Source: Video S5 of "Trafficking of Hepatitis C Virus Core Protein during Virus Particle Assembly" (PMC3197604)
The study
The authors put a small tetracysteine tag in the core protein of hepatitis C virus (clone Jc1/core(TC)), label it with membrane-permeable biarsenical dyes and image it in live, virus-producing human hepatoma cells (Huh-7.5), to follow where core goes during virus assembly.

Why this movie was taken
It belongs to a drug experiment with Brefeldin A (BFA), which disrupts ER-Golgi trafficking by inhibiting activation of ARF1. Huh-7.5 cells were labelled with FlAsH 48 h after infection, treated with 1 µg/ml BFA for 3 h, then imaged with BFA still present; a companion movie follows cells after washout. Green is FlAsH-labelled core, the only channel shown; lipid droplets, nuclei and microtubules are not marked. Single panel, live spinning-disc confocal, 60× objective. The printed clock runs from 0 to 28 min 54 s. The caption gives one frame every 47 s, but the file's 30 frames over that time imply about 60 s. Scale bar 8 µm.

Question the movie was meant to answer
How, if at all, do the core-labelled structures move while BFA is present?

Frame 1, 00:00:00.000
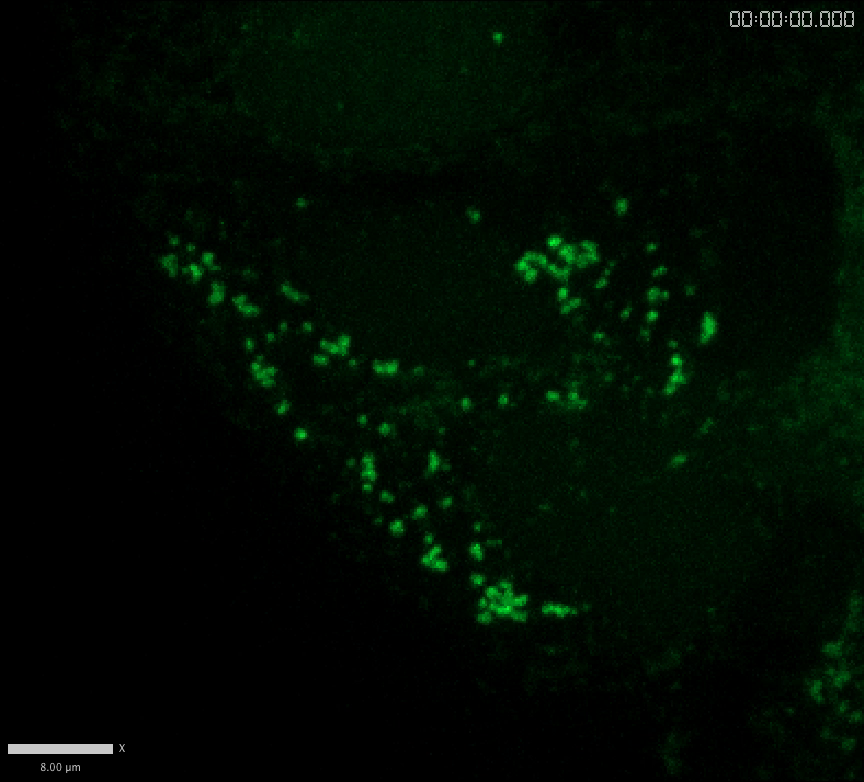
Hepatitis C virus core protein, the capsid protein, is seen here after 3 h in BFA, distributed among discrete cytoplasmic bodies. From other work, core is cleaved from the viral polyprotein at the ER and moves onto lipid droplets. Viral proteins including NS2 and NS3-4A then help draw it back to ER-associated assembly sites, and enveloped particles leave through the secretory pathway. Core in such cells is known both as caps on large, nearly immotile droplets and as droplet-independent puncta that travel along microtubules. BFA blocks ARF1 activation, collapsing ER-Golgi traffic, so the movie asks whether any core-bearing structures still travel without it.

Core occupies separate spots, many about 1 µm or less across, and knots several micrometres wide. These line the cell edge and surround two smooth, core-poor areas that are probably nuclei, either in one binucleate cell or in two abutting cells. The knots, some with curved outlines, probably represent core on clustered droplets, and the isolated spots could be small droplets or trafficking puncta; without a droplet marker, shape cannot decide. The weak haze may be ER-associated core or dye background. BFA has not dispersed core, but one frame cannot reveal motility, nor whether the drug produced this arrangement.

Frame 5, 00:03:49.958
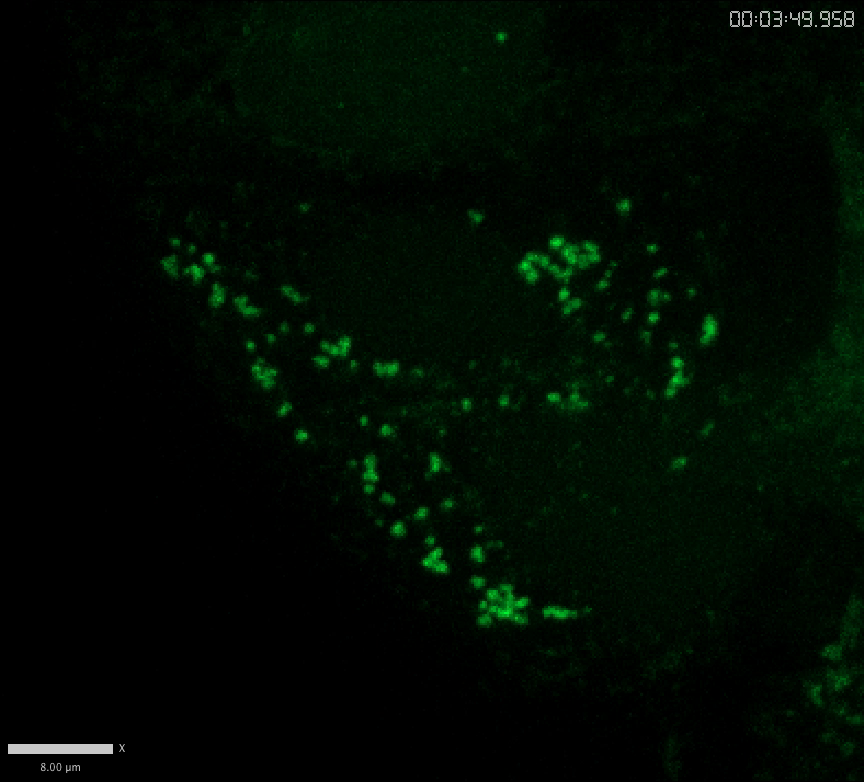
Core stays where it was: over nearly four minutes of BFA, none of the clearly resolved core bodies makes a directed run. The isolated spots can be matched one to one between the start and now, and the clusters keep their internal arrangement, including the rosette at the cell margin, with no obvious fusion, splitting or dispersal. The whole pattern shifts together by roughly 0.2–0.3 µm, which is drift rather than transport.

Motor-driven cargo commonly covers micrometres within one of these sampling gaps, so most visible core is probably held in place. This fits core on anchored lipid droplets, including many of the small spots I had left open as possible trafficking puncta. BFA may be preventing motile puncta from forming or leaving the ER, but droplet-bound core is nearly immotile without the drug too, so stillness alone cannot show that BFA caused it. Faint or brief travellers could escape this sampling.

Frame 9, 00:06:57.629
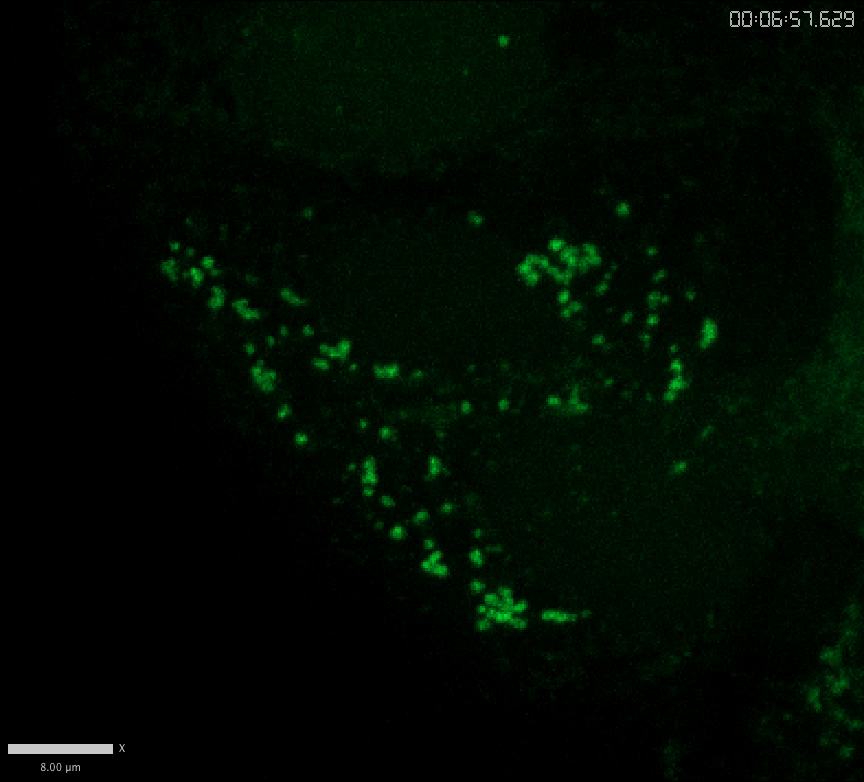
Core bodies remain parked for another three minutes: they keep their neighbours, and both the marginal rosette and the large cluster beside the presumptive nucleus hold their internal layout. After the shared drift of about 0.2–0.3 µm is discounted, the largest displacement I can follow is an isolated spot beside that nucleus, near the border with the neighbouring core-poor cell, which creeps roughly 0.35 µm. Motile core puncta in untreated cells average about 0.13 µm/s over runs of about 2.5 µm (PMC3252379), so this looks like a loosely tethered body rather than microtubule transport.

The cell-tip cluster dims by about a fifth near 4:37–5:24, the rosette by about a tenth, and both largely recover by 6:58 with every body in place, so the cell probably dipped briefly out of focus rather than losing core. Clusters neither shed nor gain recognisable spots, though exchange of single molecules would be invisible.

The diffuse patch between the presumptive nuclei also dims and returns, but comes back slightly farther from the free cell edge, by about half a micrometre, while the spots beside it stay put. It could be ER-associated core or another dye-holding compartment shifting in the cytoplasm. Without an untreated comparison, BFA's contribution remains unresolved.

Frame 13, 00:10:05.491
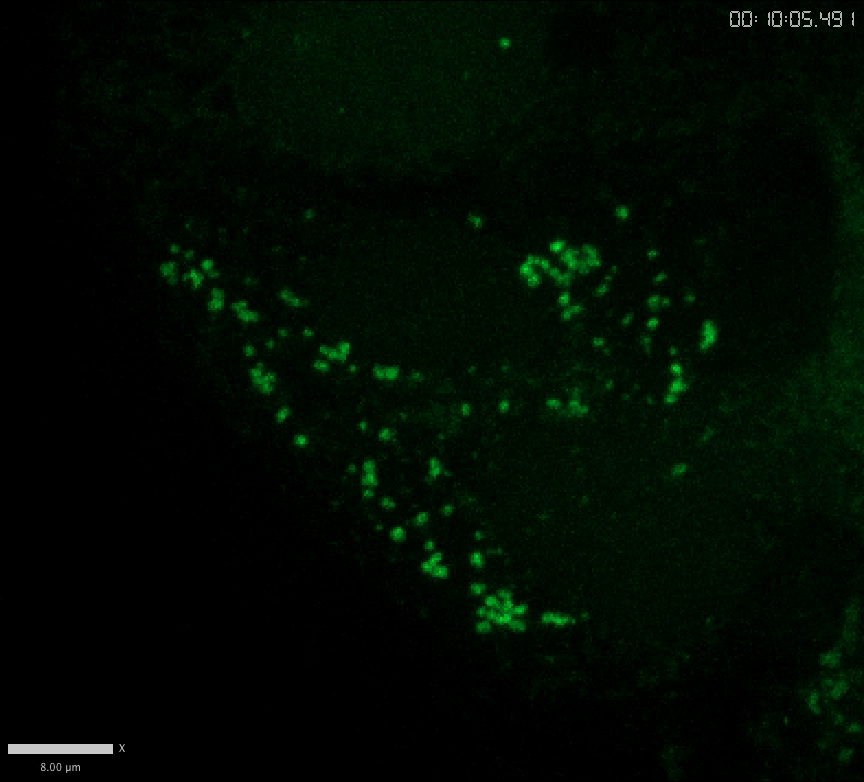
Core-bearing bodies remain held in place at ten minutes. The isolated spots along the cell margin and between the two presumptive nuclei keep their neighbours at each 47 s sample, and none leaves on a directed run. The small displacement they share, about 0.2 µm, is again drift of the cell or stage, and even the creeping spot gains only about 0.1 µm.

The marginal rosette keeps its outline. Slight differences in its lobes and in the triangular body between the presumptive nuclei are within what jostling of clustered droplets or a small focus change would produce, so I would not read them as fission or core loading.

The diffuse patch in the strip between the nuclei does change: it advances about another half micrometre away from the free cell edge and comes to lie against an isolated spot that does not move. A broad compartment is therefore shifting slowly past anchored core, which suggests that the bodies are not simply carried by the surrounding cytoplasm. Stable positions favour attachment to neighbouring droplets, ER or cytoskeleton over free diffusion, but cannot say which. The result also fits BFA suppressing a motile core population, yet a small or dim travelling pool could cross the thin optical section between samples and be missed.

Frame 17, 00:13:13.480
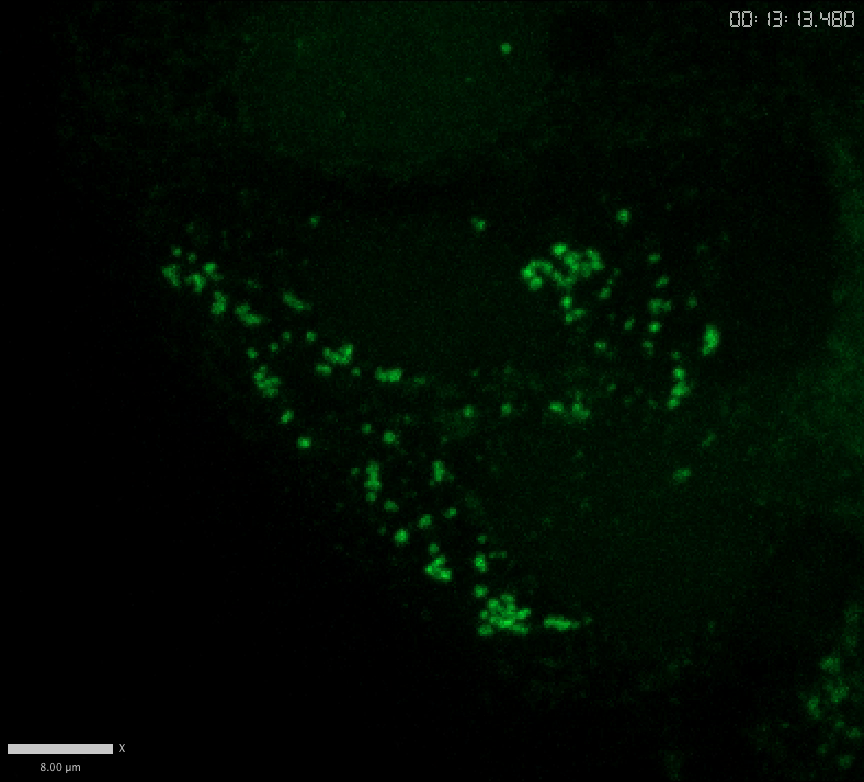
Core-bearing bodies stay anchored for another three minutes, now past thirteen minutes of recording, and again no resolved spot makes a directed run. The cell-edge chain, the marginal rosette and the spots between the presumptive nuclei keep their neighbours at every sample, moving together by about 0.3 µm. The isolated spot near the border with the neighbouring core-poor cell is the exception: it advances another 0.25–0.3 µm, making about 1 µm relative to its neighbours since the start, toward the presumptive nucleus beside the large cluster. At roughly 0.07–0.08 µm per minute this is far below motor transport, and probably reflects loose tethering or local cytoplasmic movement.

The diffuse patch between the nuclei continues away from the free cell edge and now overlaps the isolated spot it had been approaching, which stays where it was. The patch is several micrometres wide and moves as a whole, so it is more likely a shifting stretch of membrane or organelles than a core carrier.

The large cluster beside the presumptive nucleus keeps its curved, scalloped arrangement, as expected if core coats or caps droplets packed together, though no droplet marker confirms this. Its persistence argues against appreciable droplet clustering, dispersal or bulk core release on this timescale. Since BFA acted for three hours before imaging, any redistribution of core it caused may already have been complete.

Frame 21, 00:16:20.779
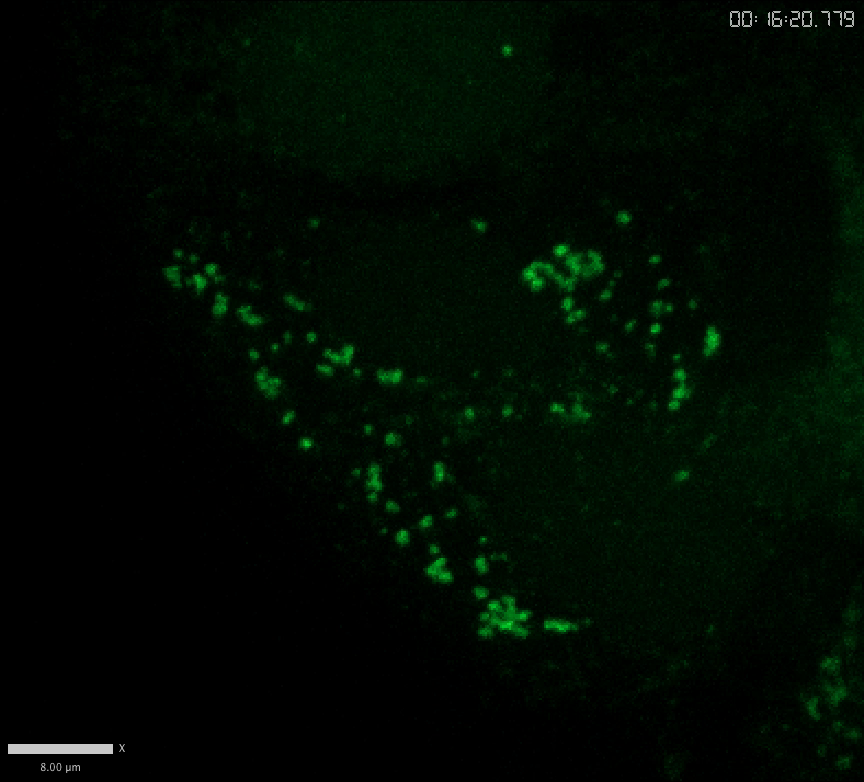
Core bodies stay anchored past sixteen minutes in BFA. Every resolved body keeps its neighbours, with only a shared drift of about 0.15 µm, and none makes a directed run. The smallest isolated spots, the best candidates for trafficking puncta, are as still as the large clusters, and the creeping spot pauses. Faint specks between the presumptive nuclei come and go between samples, but none can be followed along a path.

The diffuse patch in that strip does move, its trailing side withdrawing from the free cell edge by a further half micrometre or more while the spots around it stay fixed. This is slow displacement of a broad compartment, not delivery of a punctum.

The bodies lose only about 3–5% of their brightness in this interval, but have slipped to roughly 85–95% of their starting level, fairly evenly across the cell. Gradual bleaching is the simplest explanation; a slow loss of core cannot be excluded. BFA does not directly dismantle microtubules, so if it suppresses core traffic, it probably does so by blocking formation or ER exit of motile carriers rather than by removing their tracks. No other cargo is labelled here, however, so a general slowing of transport in this cell cannot be excluded.

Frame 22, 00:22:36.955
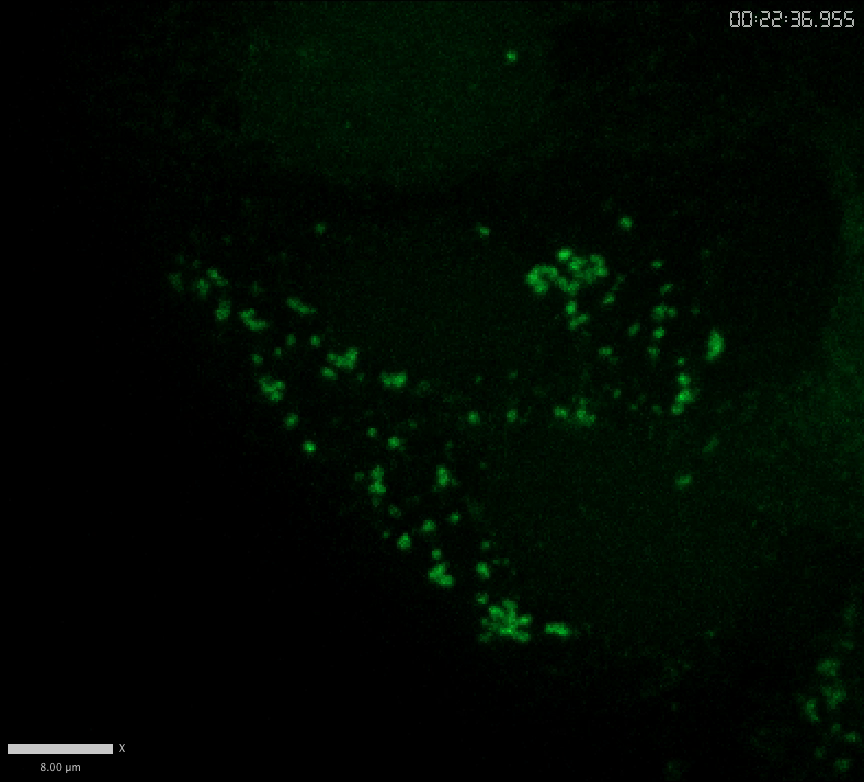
Core-bearing bodies remain anchored past twenty-two minutes in BFA. Over this longer gap, more than six minutes without a sample, the isolated spots and clusters can still be matched one to one, and almost none has changed place among its neighbours. Bodies throughout the cell shift by a similar amount, about 0.4 µm, differing slightly in direction between the tip and the rosette. Bodies in the neighbouring cell beyond the rosette move differently, ending nearly 0.5 µm closer in position relative to this cell's bodies, so the two cells are slowly shifting or deforming against each other. The creeping spot gains about another 0.2 µm.

Core signal falls in a graded way: by about a third in the cell-tip cluster, by a tenth to a fifth along the free edge and in the rosette, and hardly at all near the large cluster and the far side of the cell. The diffuse nuclear signal drops too, and dimmed bodies keep their positions. The cell has therefore probably slipped partly out of the thin optical section, its thin margin most, as in the brief dip near five minutes. Local core loss is possible, but no travelling puncta are seen leaving.

The diffuse patch between the nuclei is faint in this focus and hard to place.

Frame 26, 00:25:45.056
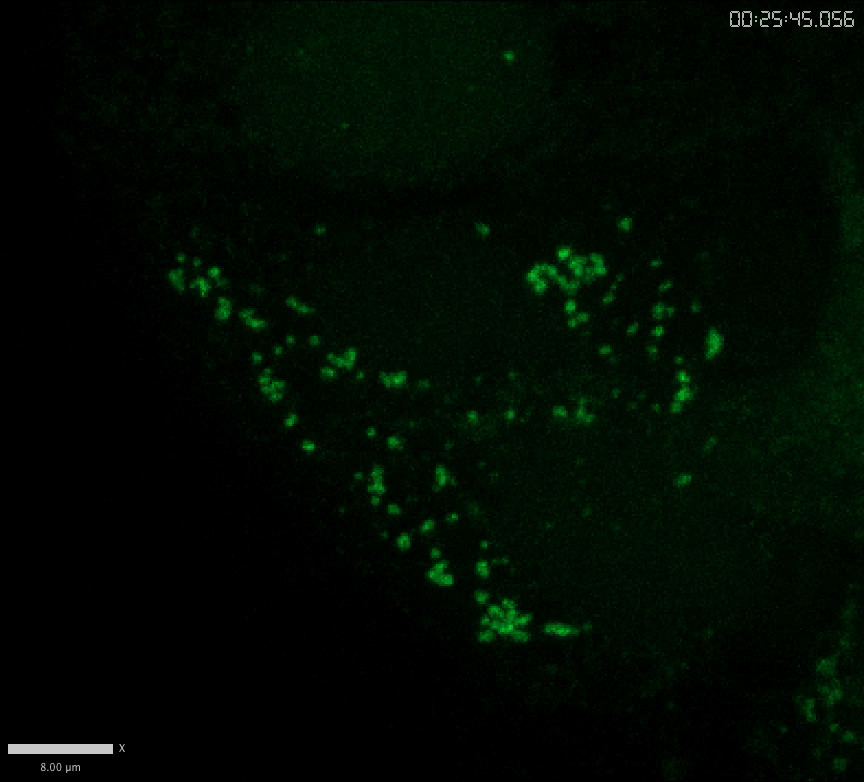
Core bodies remain anchored nearly 26 minutes into the recording, and signal now returns in those that had dimmed. The cell-tip cluster recovers most of its brightness by 24:11, within two samples, and the rosette regains most of its loss; bodies in the neighbouring cell change little. Recovery without any arriving puncta favours refocusing of the cell through the thin optical section, and makes local core loss unlikely as the cause of the dip. Brightness settles at about 80–85% of its starting value, however, so a slow decline, probably bleaching, underlies it.

The small spot just below an elongated body near the cell edge is distinct again, and the short body beside the rosette regains its tapered end. Both had the same form at 16:21, so existing core has come back into focus rather than budding or being delivered. All other resolved bodies keep their neighbours; their shared drift wobbles by up to about 0.2 µm between samples but nearly cancels over the interval, and none makes a directed run.

As focus returns, the diffuse patch between the nuclei reappears on the far side of the isolated spot it had overlapped, while that spot has not moved. The patch has thus passed anchored core, which suggests rearrangement of the surrounding cytoplasm rather than transport of the core bodies.

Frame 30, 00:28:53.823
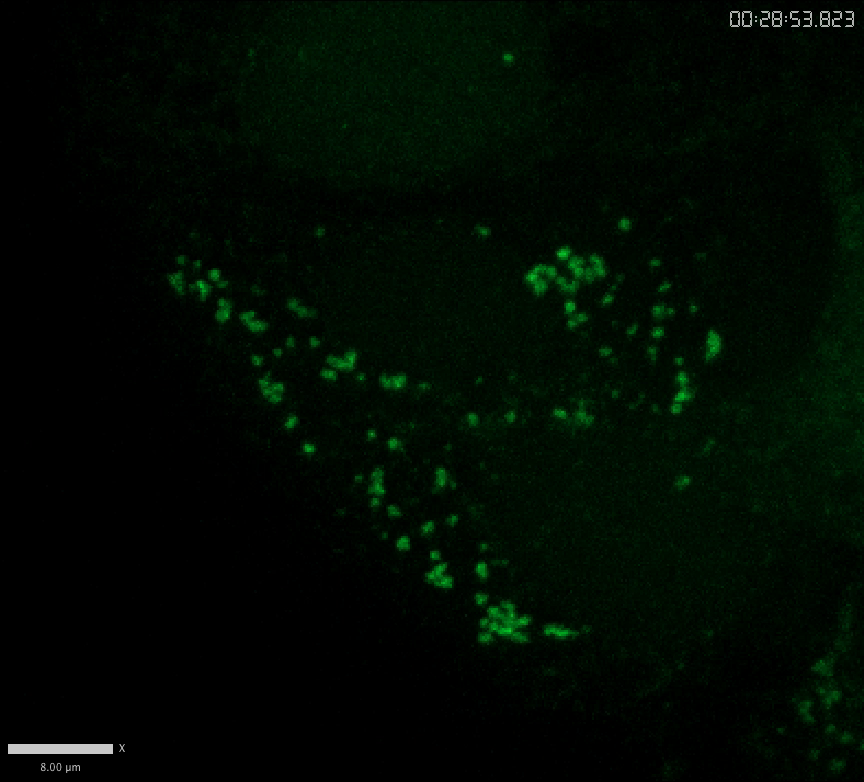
Core bodies end the recording nearly as they began: after nearly 29 minutes in BFA, no resolved body has made a directed run. The isolated spots and clusters keep their neighbours at every 47 s sample. Their shared shift of about 0.2 µm reverses and returns between samples, so it is stage or focus jitter rather than cell movement. Bodies in the neighbouring cell move about 0.2–0.3 µm sideways as a group, continuing a slow shift of that cell relative to this one.

The small spot below the elongated body and the tapered body beside the rosette both persist in place, supporting my reading of anchored core that had come into focus. The creeping spot is now still, about 1.3 µm from where it began relative to its neighbours. The diffuse patch between the nuclei advances only slightly, ending some 4 µm from its first position, having passed stationary spots.

The movie's answer is that nearly all visible core bodies are immobile while BFA is present, as expected if droplet-bound core remains but ARF1-dependent traffic yields few or no motile puncta. In a related tagged-core study BFA significantly slowed motile puncta (PMC3252379). This cell was not filmed before the drug, so untreated cells are needed to show that motility was lost, and the washout movie to test whether it returns.

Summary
HCV core is cleaved from the viral polyprotein at the ER, gathers on lipid droplets and is then drawn to ER-associated assembly sites. In other work, some core also travels in motile puncta along microtubules. Here, after 3 h in BFA, core occupies discrete spots and clusters around two presumptive nuclei. From 0 to 28:54 these bodies keep their layout, including the marginal rosette and the scalloped perinuclear cluster. They were probably anchored on droplets or ER, although neither is marked.

Most bodies shift together, by about 1.2–1.7 µm in total. Signal at the cell tip dips near 5 min and again at 22:37, each time returning without visible arrivals, which favours focus changes over core loss. Beneath these dips the bodies fade by about a fifth, probably by bleaching.

Two things do move. An isolated spot near the border with the neighbouring core-poor cell creeps about 1.3 µm, and a diffuse patch between the nuclei shifts about 4 µm past stationary spots. No resolved body makes a fast directed run.

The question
The movie answers partly. With BFA present, nearly all resolved core bodies only drift or jostle: frames at 0:00, 6:57, 13:13, 22:37 and 28:54 show the same spots and clusters in nearly the same arrangement. The companion movies show that such sampling can reveal motility: after washout, one bright core punctum travels about 10 µm in under 8 min at 91 s sampling, and untreated cells show many spots changing place between samples a minute apart. No comparably bright traveller appears here.

The answer is weaker for faint or brief travellers, which could cross between samples or leave focus; samples are mostly 47 s apart, with one gap of over six minutes after 16:21. These are also different cells, so the movie alone cannot show that BFA stopped motility, and most bodies stay put after washout too, as expected of droplet-bound core. A related study found that BFA significantly slows motile core puncta (PMC3252379).

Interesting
1. The diffuse patch in the strip between the presumptive nuclei, about 3 µm wide, moves away from the free cell edge at roughly 0.15 µm per minute and passes a core spot that stays fixed. The shift is fairly certain, its identity is not: it could be ER-associated core, or an organelle holding dye. ER and Golgi markers and an uninfected dye control would tell.

2. One isolated core spot creeps about 1.3 µm past its neighbours toward the presumptive nucleus beside the large cluster, about 1 µm of it by 13:13, with pauses, and is nearly still after 25:45. It could be a loosely tethered droplet, or be carried by local cytoplasm. Droplet and membrane markers, with nocodazole, would separate these.

3. The cell bordering the creeping spot shows diffuse haze but almost no core bodies throughout. It could be uninfected, earlier in infection, or sectioned away from its droplets. Z-stacks, uninfected dye controls and NS5A staining would help.

4. Core bodies in the neighbouring cell beyond the rosette move steadily toward this cell, by about 0.9 µm relative to the rosette and 1.3 µm relative to the middle of the cell, yet stay grouped. The rosette also shifts about 0.6 µm relative to the cell tip. Core is probably embedded in cytoplasm that deforms or rotates with the cells. Membrane labelling and inert tracer particles in three dimensions would test this.

